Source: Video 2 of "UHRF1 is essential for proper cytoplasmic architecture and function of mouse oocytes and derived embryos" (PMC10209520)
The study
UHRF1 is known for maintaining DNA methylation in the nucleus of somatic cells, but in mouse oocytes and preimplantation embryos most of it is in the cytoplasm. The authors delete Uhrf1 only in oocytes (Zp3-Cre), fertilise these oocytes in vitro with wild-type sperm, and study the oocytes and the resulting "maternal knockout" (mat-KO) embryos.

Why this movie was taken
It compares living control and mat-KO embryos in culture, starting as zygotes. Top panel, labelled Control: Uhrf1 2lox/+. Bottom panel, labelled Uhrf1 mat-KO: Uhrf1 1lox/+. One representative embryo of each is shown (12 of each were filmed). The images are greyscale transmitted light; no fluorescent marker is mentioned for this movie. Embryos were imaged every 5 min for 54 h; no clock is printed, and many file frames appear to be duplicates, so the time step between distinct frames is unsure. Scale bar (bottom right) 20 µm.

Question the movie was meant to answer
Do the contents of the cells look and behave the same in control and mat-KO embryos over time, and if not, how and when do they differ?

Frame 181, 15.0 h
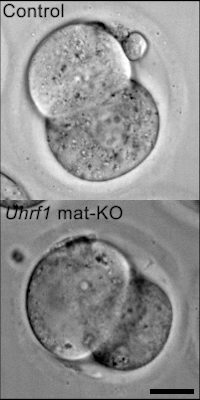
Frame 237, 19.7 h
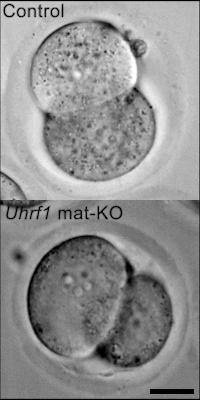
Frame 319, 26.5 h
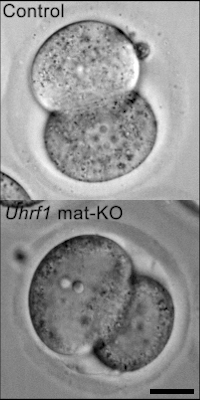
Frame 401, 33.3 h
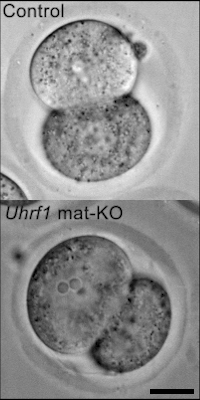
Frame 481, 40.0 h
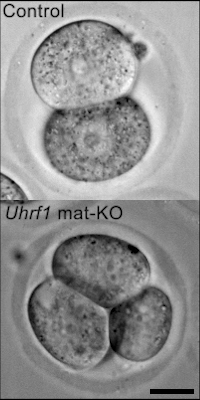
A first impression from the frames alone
The mat-KO nucleus itself seems unanchored: its nucleolar bodies keep reshuffling while the control's keep their layout for hours. Frames: the mat-KO nucleolar bodies change arrangement between almost all sampled times, including 19.7 to 20.0 h. Visible number goes from about five to two or three, and by 35.4 h the cluster sits lower in the cell. In the control, the lower nucleus keeps a recognisable group of about four bodies through roughly 24.7 to 29.2 h, and the upper nucleus keeps a bright body near one site for many hours. Inference: the nucleus may rotate, drift or deform more when the surrounding scaffold is lost, extending the defect beyond granules. Movement of bodies within the nucleus, fusion, or nuclear movement through focus could also explain it.

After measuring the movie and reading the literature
Nuclei jitter faster in embryos lacking maternal UHRF1
In two-cell mouse embryos made from eggs without UHRF1, the nucleus is jostled almost three times as far every ten minutes as in controls (all 12 mutant embryos above all 12 controls in one movie), although over four to eight hours the two groups do not clearly differ.

What could not be tested comes first: no inhibitor, rescue or second lattice mutant is available, so the cause is open; nuclear rotation could be seen in only one embryo; and the idea of a nucleus drifting free was tested and not supported.

What is seen is clear. In the main movie, the nucleolar bodies of the larger mat-KO cell slide, overlap and change depth at almost every 10-min step, while the lower control nucleus keeps a four-body layout. The nuclear window shifted 1.26 um per step against 0.44 um, and turned by 16 degrees or more in 25% versus 0% of steps. Nearby mat-KO cytoplasm shifted similarly, so the nucleus moves within a moving cytoplasm. The fall in the number of bodies is weak evidence, because control bodies change too.

Video 1, with H2B-marked nuclei, gives the count. Relative to the embryo, two-cell nuclei moved 0.42 px per 10 min in controls and 1.19 px in mat-KO; all 12 mat-KO embryos exceeded all 12 controls. The distance between sister nuclei, which stage drift cannot alter, separated them just as fully. Embryo movement, axis rotation and outline overlap were equal, embryos with evenly sized nuclei alone (10 versus 6) did not overlap, and jitter added to control nuclei was recovered.

The excess is short-lived. It is 6.6-fold in mean-square displacement at 10 min, still strong at 1 h, but not significant at 4 h (p=0.078) or 8 h (p=0.42), nor in total spread (p=0.16). The nucleus is shaken, not set adrift.

A likely reading is that cytoplasm without lattices and with organelles withdrawn to the cortex no longer damps motion. Recent structures place UHRF1 inside the lattice. This is inference. Stronger active forcing would look the same, and across embryos of one genotype nuclear steps did not follow bright-field agitation, which speaks against a simple link.

The source paper describes radical granule movement but, in the text, review passages and Figs 1, 2, 4 and S3 that I examined, neither mentions nor plots nuclear motion. The nearest outside work shows that active oocyte cytoplasm moves the nucleus and oil droplets. New here is the counted extension to the nucleus of two-cell embryos lacking maternal UHRF1, a modest step from the published granule finding. An older study of PADI6 and organelle dynamics could not be read. Three-dimensional nuclear tracking with actin and microtubule inhibitors would decide the cause.

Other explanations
1. Active driving (stronger actin, vesicle or motor forces) instead of lost damping: FOR, CTTN and TLN1 up in KO oocytes. AGAINST, nothing here; not separable. About 30%, possibly combined with the best reading.
2. Whole-embryo motion, stage jitter or tumbling: AGAINST, sister distance differs in 12/12 versus 12/12, equal embryo step and axis rotation, equal outline overlap. <3%.
3. Focus drift: FOR, explains part of the contrast changes in the main movie. AGAINST, Video 1 is a projected confocal stack. <5% as sole cause.
4. Stage mismatch: AGAINST, matched window, and first and last thirds of the stage do not overlap. <5%.
5. Uneven cleavage or cell size: AGAINST, even-size embryos alone (10 versus 6) do not overlap, and size ratio does not predict step within KO (rho 0.20, p=0.53). <3%. Nuclear area was used as the size proxy, because splitting blastomeres failed.
6. Centroid error: AGAINST, row-split difference 0.06 versus 0.07 px. <2%.
7. Bodies moving inside a still nucleus: AGAINST as the whole story, nuclei themselves move. Internal motion on top is unresolved; poorer KO fit could be tilt or internal motion.
8. Fusion of bodies: plausible for the falling number, but number also changes in control.

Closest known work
Nearest opened: PMC10209520 (source), same embryos, cytoplasmic granule motion described in words; what is left as new is a count showing that the nucleus too is displaced more per 10 min, and that the excess fades by 4-8 h.
PMC7054987 (passages opened): an actin-vesicle-driven cytoplasm moves the nucleus and nucleus-sized oil droplets in mouse oocytes; same principle, different stage, about centring, no lattice mutant.
PMC13728194 and PMC13060343, passages opened: UHRF1 is a structural part of the lattice; no nuclear motion in the passages found.
PMC7902027: keyword search returned no match for live imaging or movement.
PMC9853468 and PMC6101414 (abstract openings only): speed of nucleolar bodies in human pronuclei; fusion of nucleolar bodies in mouse zygotes.
Not readable: Kan 2011, PMC3031771, on PADI6, lattices and organelle dynamics. Jentoft 2023 and Zhang 2023 not read.

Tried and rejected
Automatic nucleolar tracking failed (peaks jumped between bodies), so its distances and angles are not used. Watershed split of blastomeres failed. Nuclear roundness looked different by eye but was not significant (circularity p=0.14, eccentricity p=0.07). Zygote pronuclear separation change was larger in KO (1.00 versus 0.46 px, p=0.003, 10 versus 10) but individual values overlap and many tracks have 6-20 steps; a hint only. Long-lag image correlations, spread (p=0.025 only in the matched window) and 4-8 h displacement did not separate genotypes convincingly. Within-genotype link between nuclear steps and bright-field agitation: none.

